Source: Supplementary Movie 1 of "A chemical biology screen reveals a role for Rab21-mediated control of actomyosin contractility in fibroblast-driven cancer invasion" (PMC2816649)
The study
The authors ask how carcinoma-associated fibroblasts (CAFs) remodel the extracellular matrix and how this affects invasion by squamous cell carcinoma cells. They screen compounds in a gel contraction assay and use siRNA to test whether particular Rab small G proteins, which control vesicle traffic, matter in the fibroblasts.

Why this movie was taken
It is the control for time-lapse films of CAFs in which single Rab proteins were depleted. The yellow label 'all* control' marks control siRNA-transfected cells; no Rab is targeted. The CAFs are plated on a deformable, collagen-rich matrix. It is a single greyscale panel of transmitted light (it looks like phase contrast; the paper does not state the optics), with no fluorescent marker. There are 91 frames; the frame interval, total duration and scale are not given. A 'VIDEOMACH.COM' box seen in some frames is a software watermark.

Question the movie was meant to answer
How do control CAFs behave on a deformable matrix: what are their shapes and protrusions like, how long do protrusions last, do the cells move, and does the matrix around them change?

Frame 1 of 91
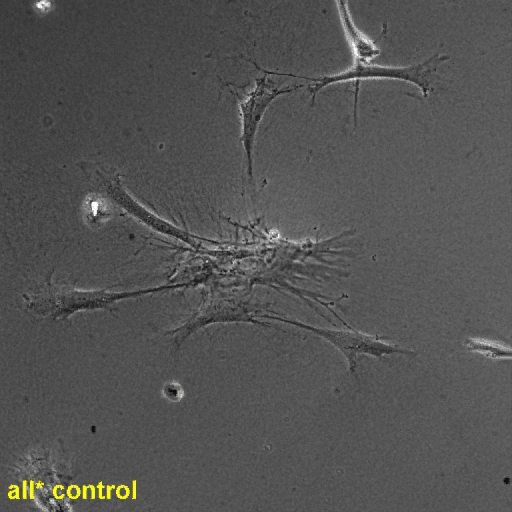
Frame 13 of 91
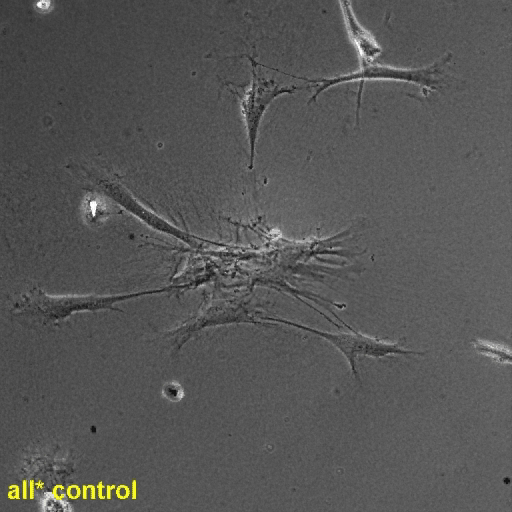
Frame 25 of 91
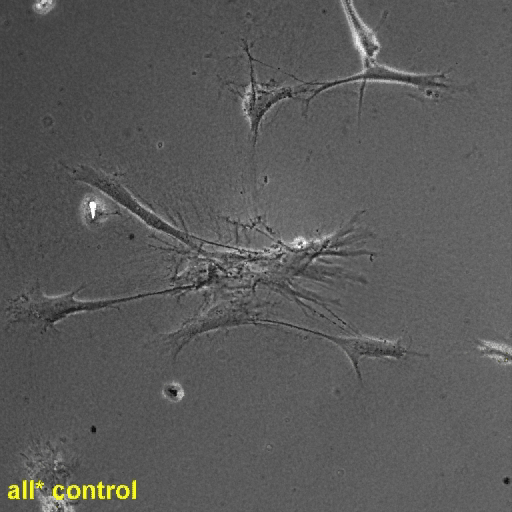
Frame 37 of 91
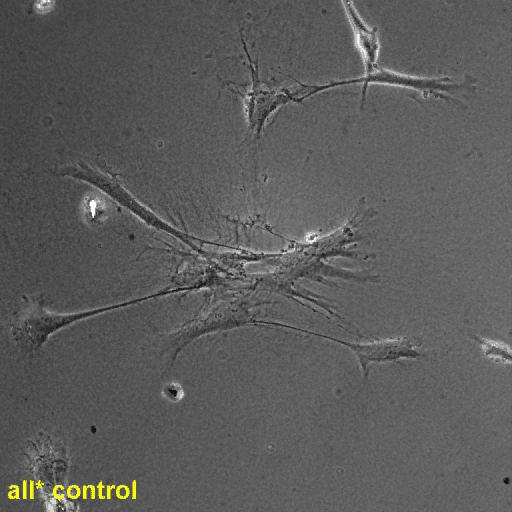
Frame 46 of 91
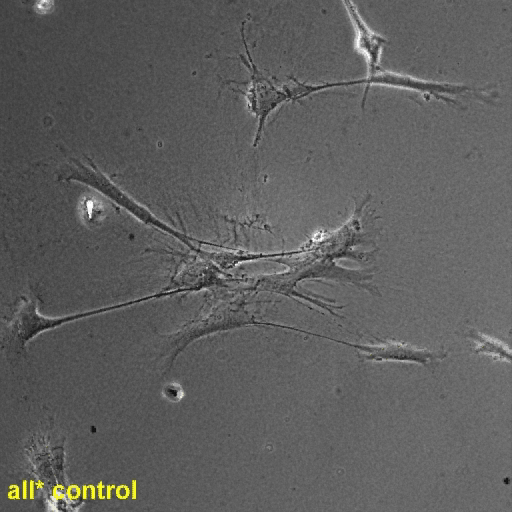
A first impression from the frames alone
A knobbed, branched remnant stays on the gel as the cell leaves and then rides with the matrix. Seen: in frame 1 dark knobs form a chain roughly parallel to the cluster's edge, joined to the cluster by thin, nearly parallel lines. The link to the right-hand cell thins from about frame 25 and breaks near 42-44. The chain then keeps its branched form to frame 91 while shifting with the striations. Inference: the knobs may be adhesion-held ends of retraction fibres, making this a membrane track or migrasome-like deposit. Known: migrating cells can leave migrasomes on retraction fibres, and CAFs have been reported to leave integrin-anchored membrane tracks (cited in the earlier summary). The comb could instead be collagen that the cell aligned, with debris stuck to it. A deposit that moves with the gel would also record later strain.

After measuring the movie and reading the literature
Branched cell remnant left on gel
As one fibroblast pulls away, its last thread thins and breaks and leaves a branched, beaded scrap on the soft gel; the scrap keeps its shape and then moves with the gel.

What cannot be tested comes first. The film has no marker for membrane, integrin or collagen, and four of the five knobs are present in frame 1. Their cell origin is therefore inferred.

What is seen is clear. A carcinoma-associated fibroblast retreats to the right. Knobs on the upper flank are joined to it by oblique strands above a comb of upright lines. The strands reduce to one by frame 26, which fades by 40 and is gone by 44-46, leaving a stump on the cell. A fifth knob becomes distinct on that strand at about frames 22-28. All five knobs stay far darker than blank gel, and the chain changes length by only 5% from frame 46 to 91.

The chain then moves with the gel. From frame 46 to 90, 5 of 5 knobs shift 7-10 px left. Blank gel to the left and just below does likewise; gel above right moves only 3-5.5 px, so some slip is not excluded. Fixed specks barely move sideways, and the texture is not a camera pattern.

One event hints at coupling between cells. At frames 53-54 the triangular cell's tail detaches with its largest jump, 21 px. In the same frame the knobs make their largest step, 0.97 px down, or 0.72 net of fixed specks; nearby blank gel moves 1.02 px and far gel 0.13. Against this, earlier tail steps of 5-12 px gave no drop, and a smaller knob step at 39-40 has no matching release. The cause stays untested.

My best reading is adhesion-held ends of retraction fibres torn off by the cell (about 70%). The comb is probably gel drawn into lines. Collagen or debris exposed as the cell left keeps about 25%. Only 2 of 4 retreat sites keep a branched piece, both left by one cell; the triangular tail leaves faint lines, and a knobbed prong at the lower right withdraws without a lasting trace. Migrasomes are less likely, since published ones are short-lived.

The other two films are not a fair test: Rab21-depleted cells are rounded and hardly move. Nothing follows about Rab21.

The source paper uses the film only for protrusions and matrix deformation. All seven figures were opened and none shows this remnant. Supplementary Figure 5 has uncommented dotted strands between cells. The nearest known result is branched CAF tracks (PMC10431708), followed by tail-rupture remnants with matrix recoil (PMC6414652). What is left as new is small: a remnant followed as the gel later carries it, in one film.

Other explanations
1. Collagen bundles or debris already on the gel, exposed as the cell left: about 25%. For: four of five knobs and the comb exist at frame 1; other specks lie on the gel; 2 of 4 retreat sites leave no such piece. Against: the strand thins and breaks like a cell process, and one knob becomes distinct on it.
2. Living extension of another cell beneath the cluster: about 5%. Against: form changes about 5% in 45 frames, while nearby protrusions turn over.
3. Stage drift, camera pattern, focus or video artefact: <1%. Against: fixed specks, varied motion across the field, no shared texture. A small part of the 53-54 step (0.24 px) is common to fixed specks and is subtracted.
4. Shared motion by sliding or membrane pull instead of carriage: about 15%. For: right-hand knobs move 7.2-7.5 px, gel above right 3-5.5. Against: gel just below moves 7-9 px.
5. The 53-54 jolt unrelated to the tail, or passed by a direct thread: about 30% together. For: one event only; earlier tail steps of 5-12 px gave no drop; a 0.49 px step at 39-40 has no release; the speck at (264,179) moved under 0.6 px. Against: largest tail jump and largest knob step fall in the same frame, and blank gel over a wide area moves too.

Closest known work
Nearest: PMC10431708 (opened). CAFs leave branched, occasionally beaded membrane tracks from retraction fibres, integrin beta5-anchored, stable for days, on glass and in 3D collagen, fewer on soft substrates; large vesicles vanish quickly. Same: CAFs, branched form, persistence. Differs: markers used; in the passages read, tracks are not followed as the gel deforms.
PMC6414652 (opened): tail adhesion failure on deformable fibres gives matrix recoil and leaves actin/paxillin/vinculin puncta, lifeact puncta also in collagen gel. Same: release, recoil, remnant. Differs: remnant and recoil come from one cell.
PMC5674152, PMC9786993, PMC9950420 (abstracts only): migrasomes on retraction fibres.
PMC10200693 (abstract only): integrin-linked ESCRT patches left by fibroblasts and other cells.
Left as new: only an existing remnant carried and slightly stretched (+5%) by later gel movement, in one film, with one jolt at a neighbour's detachment.

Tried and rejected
- Frame-1 template tracking failed for mid striae and specks near moving cells; replaced by sequential tracking. 'comb246' jumped to the moving cell edge before about frame 36 and was discarded there; the speck at (373,254) was lost by frame 30.
- Backward tracking of the fifth knob before frame 24 is weak (correlation 0.79-0.83); its timing rests on images.
- Chain recoil at its own link's break: sought, not found.
- Every tail shortening causing a jolt: rejected; only the final detachment (1 of 1) did, not earlier steps of 5-12 px. Tail steps listed at 59 and 66 are detection jitter after detachment.
- The 53-54 drop was first given as 0.97 px; net of fixed specks it is 0.72 px.
- Remnant at every retreat site: rejected, 2 of 4.
- Knob slip on the gel: mostly removed by patches below the chain, not fully.
- Speck at (264,179) did not show the full jolt; unresolved.
- Camera pattern: rejected.

